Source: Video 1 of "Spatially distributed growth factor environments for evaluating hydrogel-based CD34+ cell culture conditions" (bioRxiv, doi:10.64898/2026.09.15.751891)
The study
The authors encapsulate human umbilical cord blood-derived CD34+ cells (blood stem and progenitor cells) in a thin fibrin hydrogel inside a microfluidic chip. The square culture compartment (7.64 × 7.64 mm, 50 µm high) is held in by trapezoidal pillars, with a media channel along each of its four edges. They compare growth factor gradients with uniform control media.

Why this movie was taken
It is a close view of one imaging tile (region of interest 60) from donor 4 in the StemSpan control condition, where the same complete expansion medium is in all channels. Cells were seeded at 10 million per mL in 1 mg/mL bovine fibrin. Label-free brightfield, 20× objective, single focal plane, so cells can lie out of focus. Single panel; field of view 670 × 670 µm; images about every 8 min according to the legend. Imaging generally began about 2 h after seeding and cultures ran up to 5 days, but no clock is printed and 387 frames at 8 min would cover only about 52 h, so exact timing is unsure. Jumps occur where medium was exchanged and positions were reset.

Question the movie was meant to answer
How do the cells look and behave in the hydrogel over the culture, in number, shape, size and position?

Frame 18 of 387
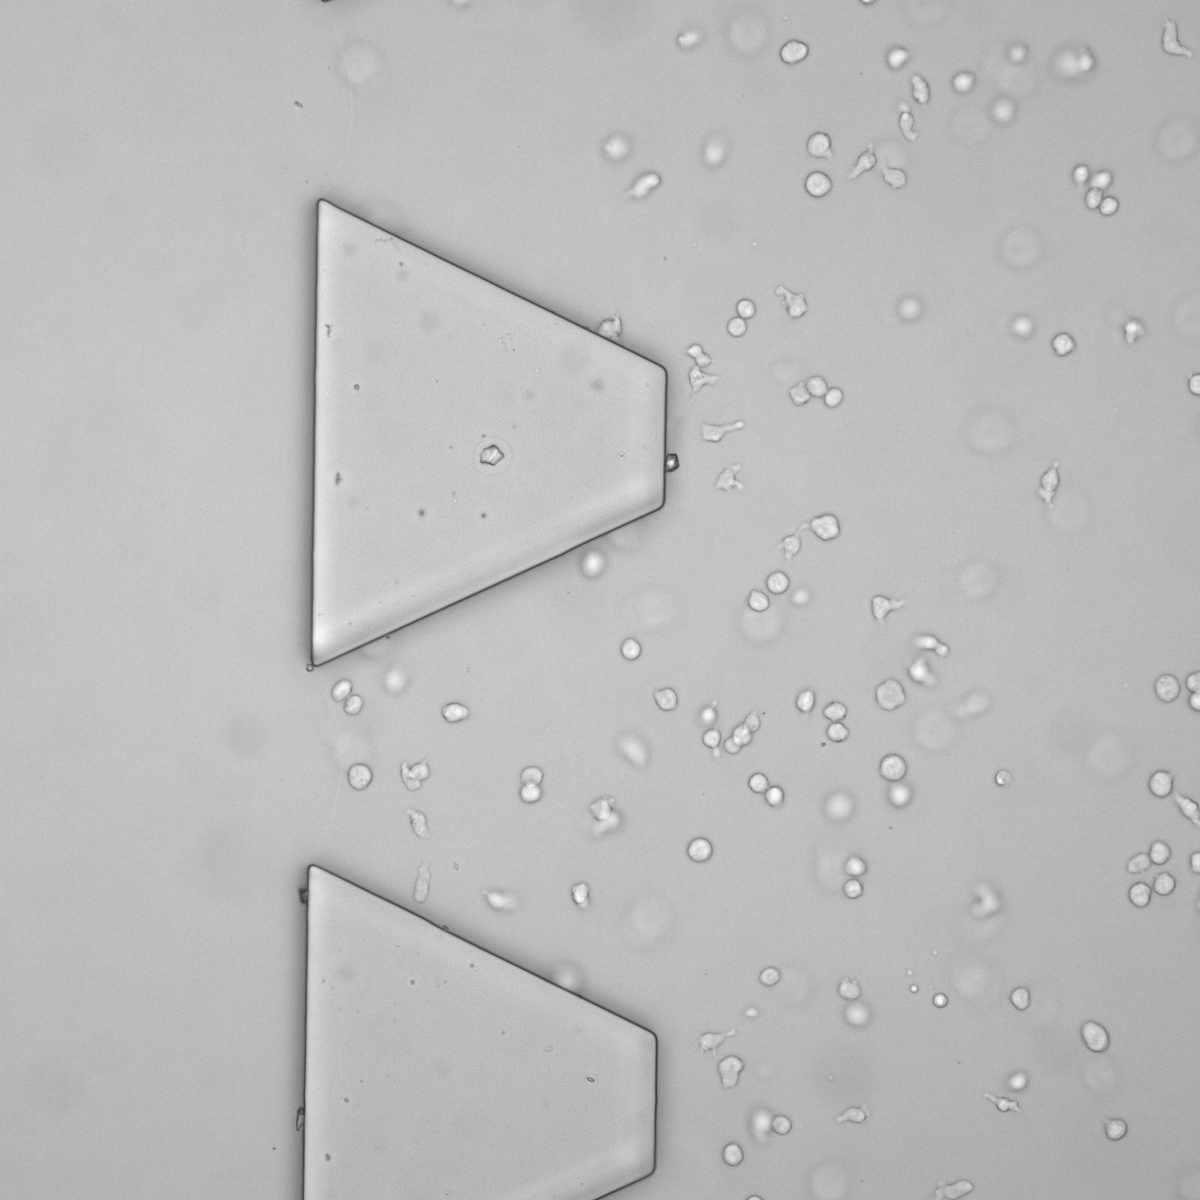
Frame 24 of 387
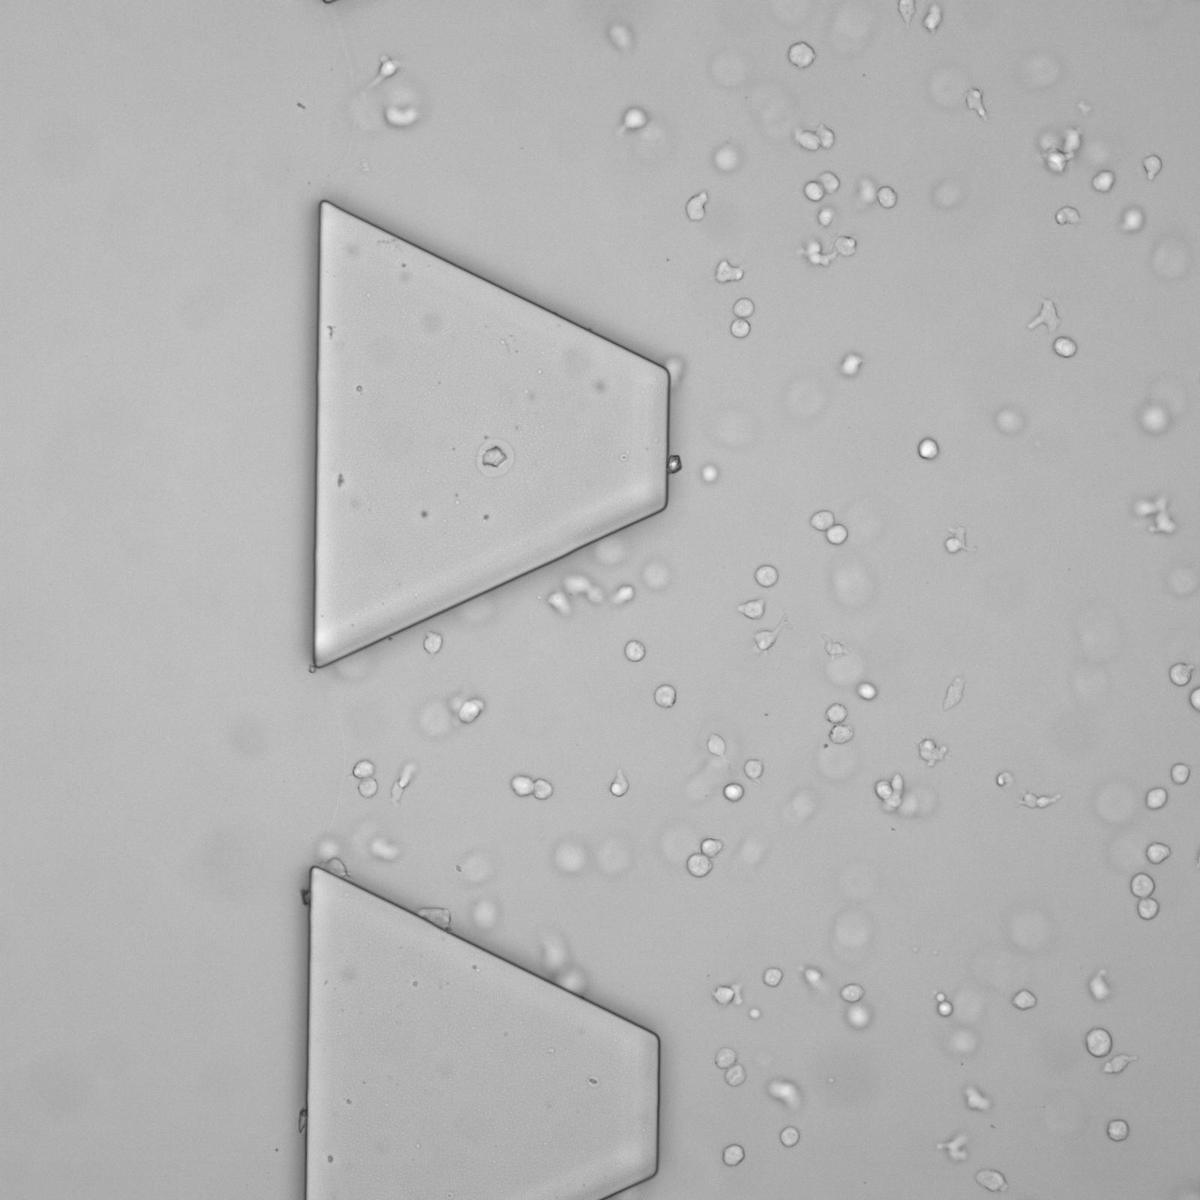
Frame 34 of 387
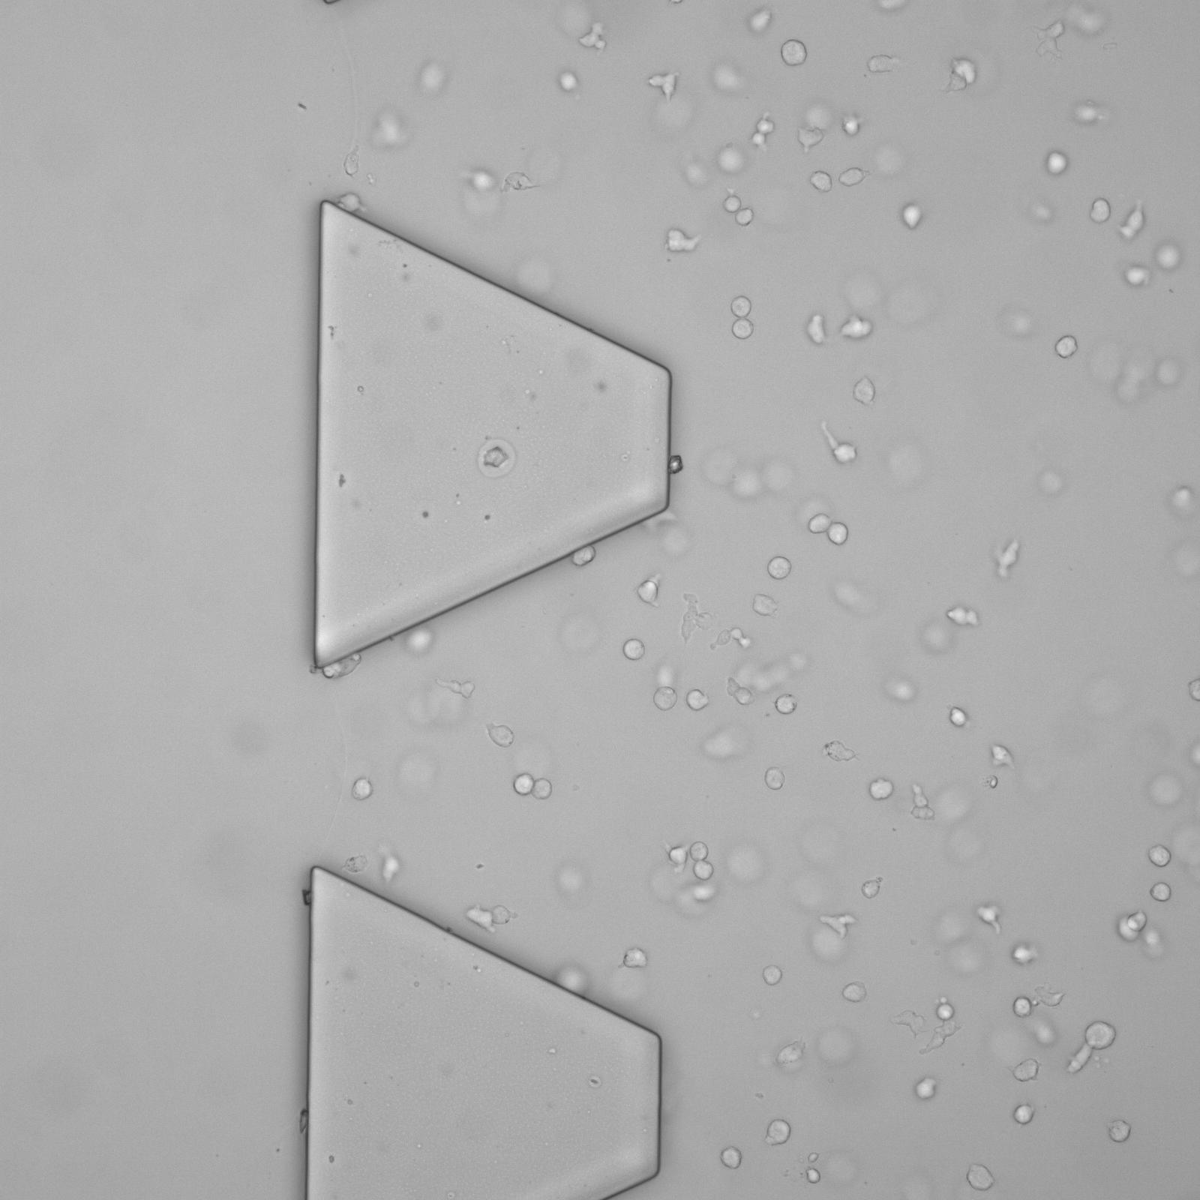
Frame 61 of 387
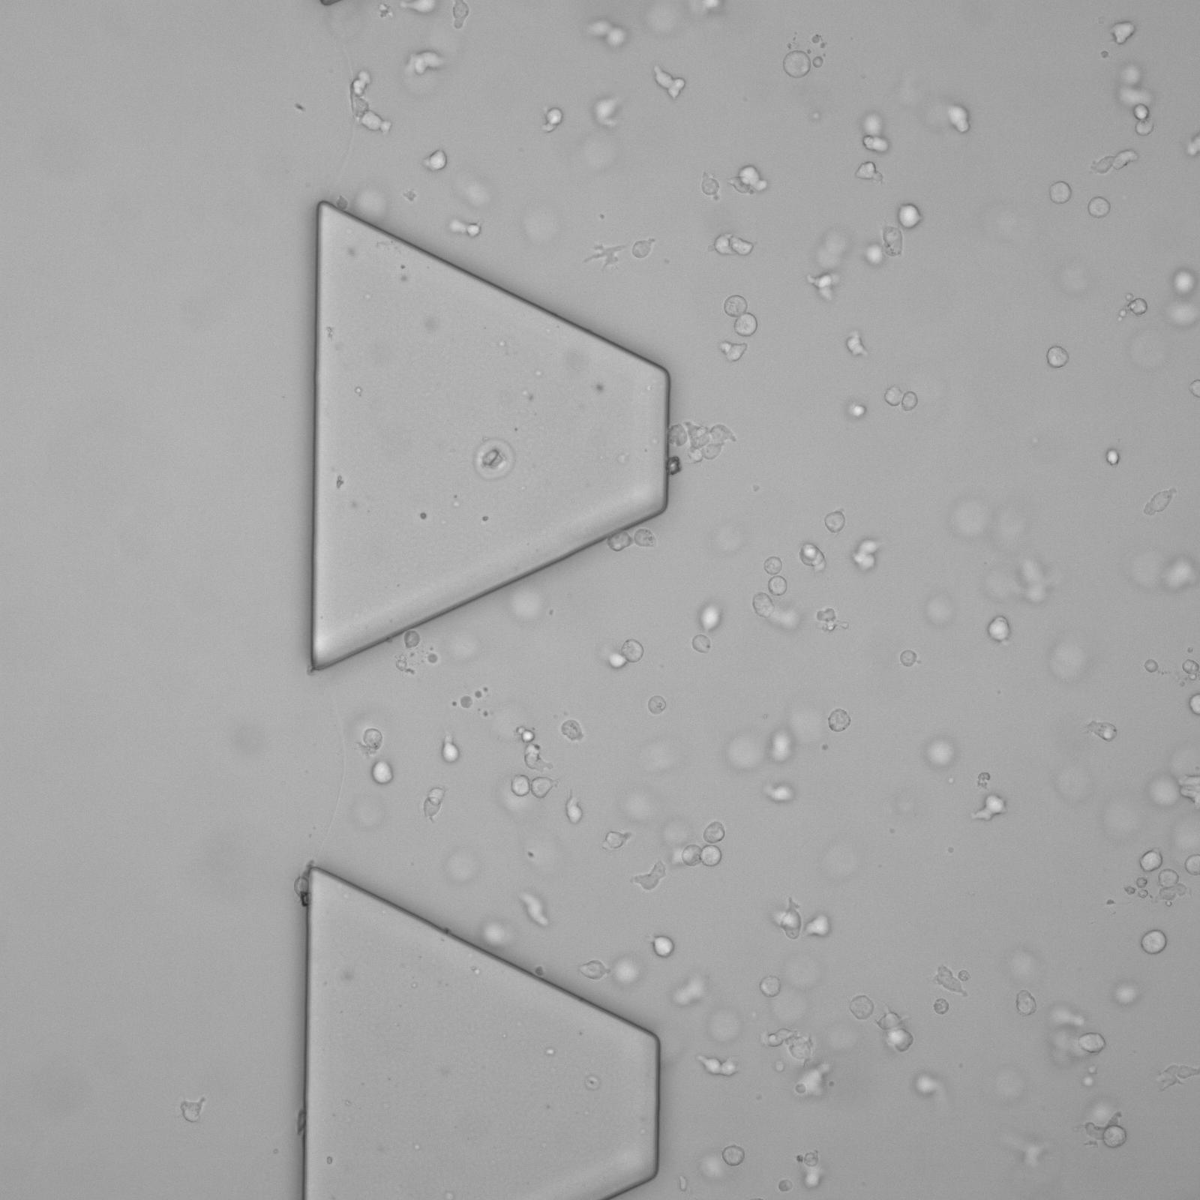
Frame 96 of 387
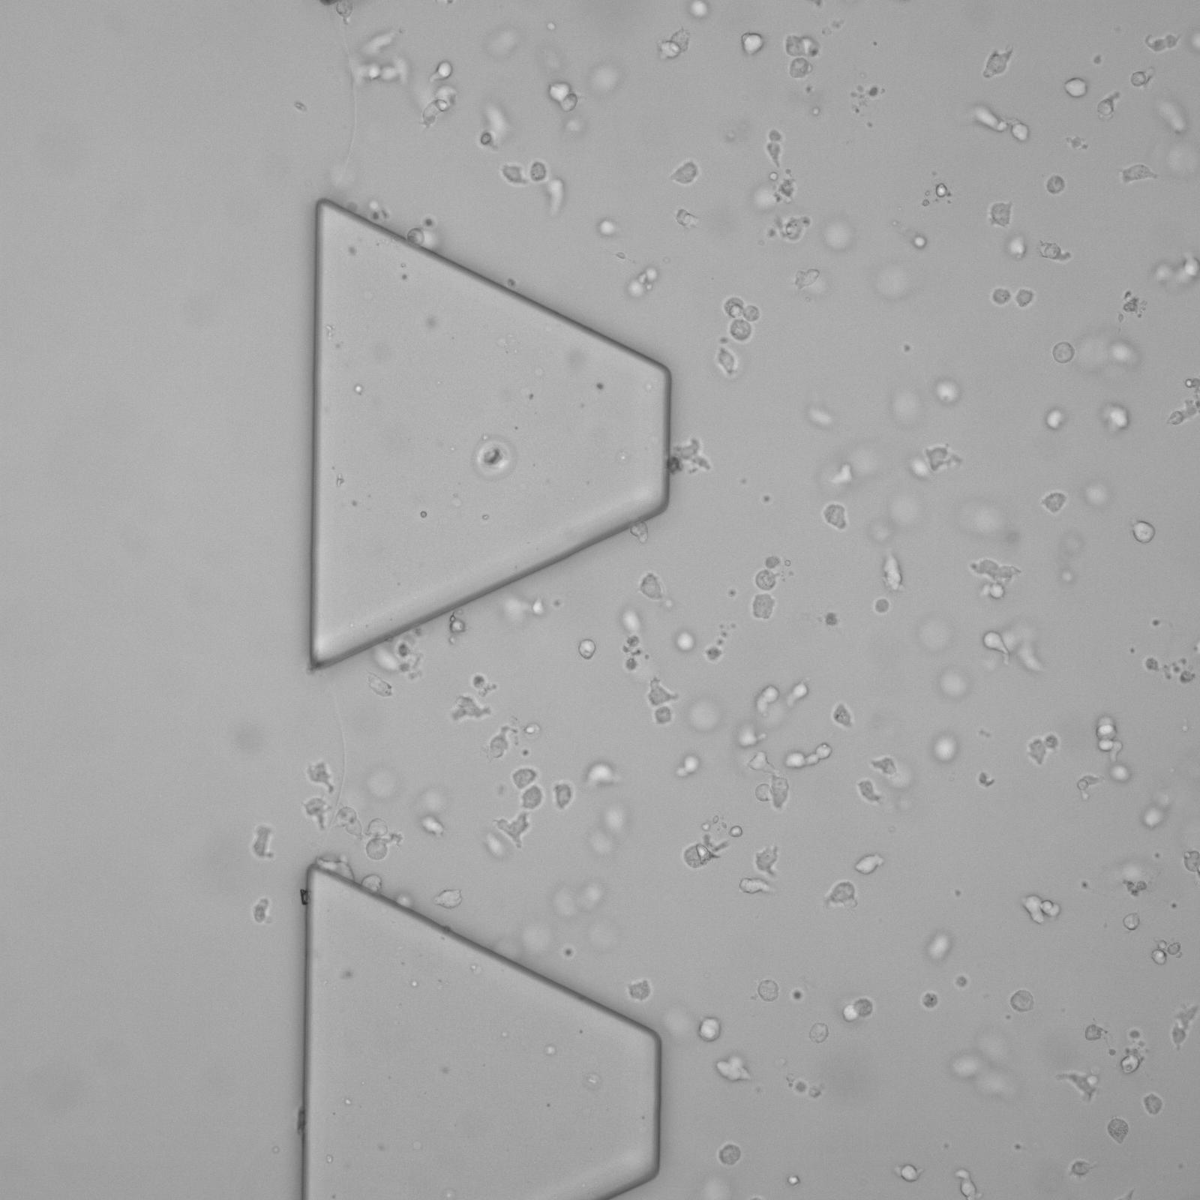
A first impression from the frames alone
A stationary pair appears not to divide for more than 60 h beside rapidly cycling sisters. Frames: a pair apparently born at frame 17 can be matched at nearly the same site in most sampled frames to about 243-254, while a neighbouring cell divides at 177 and its two probable daughters divide at 221 and 222, about 13 h later. Established: cord blood CD34+ cells differ in cycle length and sisters often correlate. Inference: the pair may be slow cycling or quiescent although bathed in the same medium. Replacement by passing cells, or division with one daughter crawling off, cannot be fully excluded in crowded frames.

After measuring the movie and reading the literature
Newborn blood-cell pair rests over two days
One pair of blood progenitor cells born together stayed side by side in the gel for about 52 hours with no division seen, while both daughters of one neighbouring cell divided again within about 13 hours; two single cells in the same view also showed no division for as long, so the pair is not exceptional.

What cannot be tested comes first. The movie has no cell-cycle, lineage or viability marker, so quiescence is untested, and the pair's identity is lost at 188-198, so the full claimed span is not confirmed.

The pair itself is real (1 of 1). A large round cell at about (530,782) divides between frames 16 and 17. I viewed every registered frame of the site from 13 to 300, with close-ups of crowded windows. From 17 to 187 two round cells stay at the same place. Other cells cross and leave. No rounding, furrow or lasting third cell is seen. At 188-198 several bodies overlap, and the two cells after 199 are unequal. Around 272-278 a third cell appears, by division or arrival.

Timing was rebuilt. The clock in Supplemental Video 3 fits both exchange jumps and gives 16, 17.5 and 18.8 min per frame, not 8. The secure interval is about 52 h, including 5 h unimaged. The claimed interval to 254 would be about 75 h.

The contrast is real for one neighbour: it divides at 177 and both daughters re-divide at 221-222, about 13 h later. A diameter reading follows that growth (10.5 to 14.6 um). In the pair the left cell does not rise to 187, but the right cell reads 10-13 um at 183-187 and both read larger after 200. That counts against strict rest and fits slow cycling.

The pair is not exceptional. Among 13 hand-picked sessile sites, two single cells also show no division in every frame over about 57 h, though one darkens and may be dying or replaced. A third stays single to 122, and its daughters show no division for the 21 h followed. These sites were chosen for staying put, so no frequency follows. Whole-chip counts rise 3.4-fold in about 70 h, a net doubling near 39 h, so many cells must be slow, arrested, dying or leaving. That last step is inference.

The paper plots stationary tracks (6B) and a serial mitosis (6D), but no resting pair appears in the passages and figures read. The nearest opened paper, PMC5531424, already shows cord blood clones of very unequal size and later cycles of 20-22 h on average. What remains new is one pair in fibrin. I score it as a single further case of known heterogeneity. A cell-cycle reporter with a viability dye, and full-rate tracking of all sessile sister pairs, would decide the cause.

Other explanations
1. Replacement by a passing cell. Before 187: about 10%. For: many visitors, 16-18 min steps, the 5 h gap. Against: visitors leave and the pair returns to the same place and layout. Across 188-254: about 50%, since 188-198 cannot be resolved.
2. A division with one daughter leaving unseen. About 5% before 187. Against: no mitotic swelling or lasting third cell, while neighbour daughters stayed adjacent for several frames. The 5 h gap could hide one.
3. Dying or terminally maturing cells (about 20%, overlapping the main explanation). For: phase-dark look later; the paper uses under 9.5 um as non-viable (Figure 3B), and several pair readings fall below that, although my inner-edge reading is not the Cellpose diameter (paper mean 22 um at start). Against: outlines keep changing to 187, and field-wide darkening from about 70 is probably focus.
4. Stem-cell quiescence: about 5%. Nothing in the movie tests it.

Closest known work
Nearest, opened: PMC5531424, time-lapse pedigrees of human cord blood CD34+ cells. Same: cell source and division history; some clones made only a few cells while others made 30-40; sister cells have strikingly similar shape-switch profiles; undivided cells remain at 72 h. Differs: liquid microwells, first division at 35-80 h, later cycles averaging 20-22 h. Left as new: only one newborn pair idle for about 52 h in fibrin, which the passages read do not describe.
PMC9519589 (passages opened): megakaryocyte-erythroid progenitors, mean cycle 10.2 h (committed erythroid) to 35.7 h (committed megakaryocyte). Same: fast and slow cells in one culture. Differs: fate known by stain.
PMC4359055 (passages opened): sorted cord blood stem cells over 140 h; subsets differ in first and second division times. Its statement that the second division is always shorter than the first is for those subsets and does not fit a slow second cycle here.
PMC8571517 (abstract only): mouse stem cells held 7 days undivided in hibernation culture.

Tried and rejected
Automatic segmentation failed in crowded and phase-dark frames: objects merged, and its means (15.6 um at 17-25, 14.2 at 61-80, then right cell 17-18 um at 98-162) drift upward, probably because halos are included. Replaced by radial-edge readings at hand-read centres. A dark-body persistence map gave many pillar edges, debris and out-of-focus rings, so it was used only to choose sites. My first draft said the (1114,1130) cell possibly divided at 181 on every-third-frame sampling; every-frame viewing shows a passer-by. The 8 min step was rejected. Videos 2 and 3 do not resolve single fates.

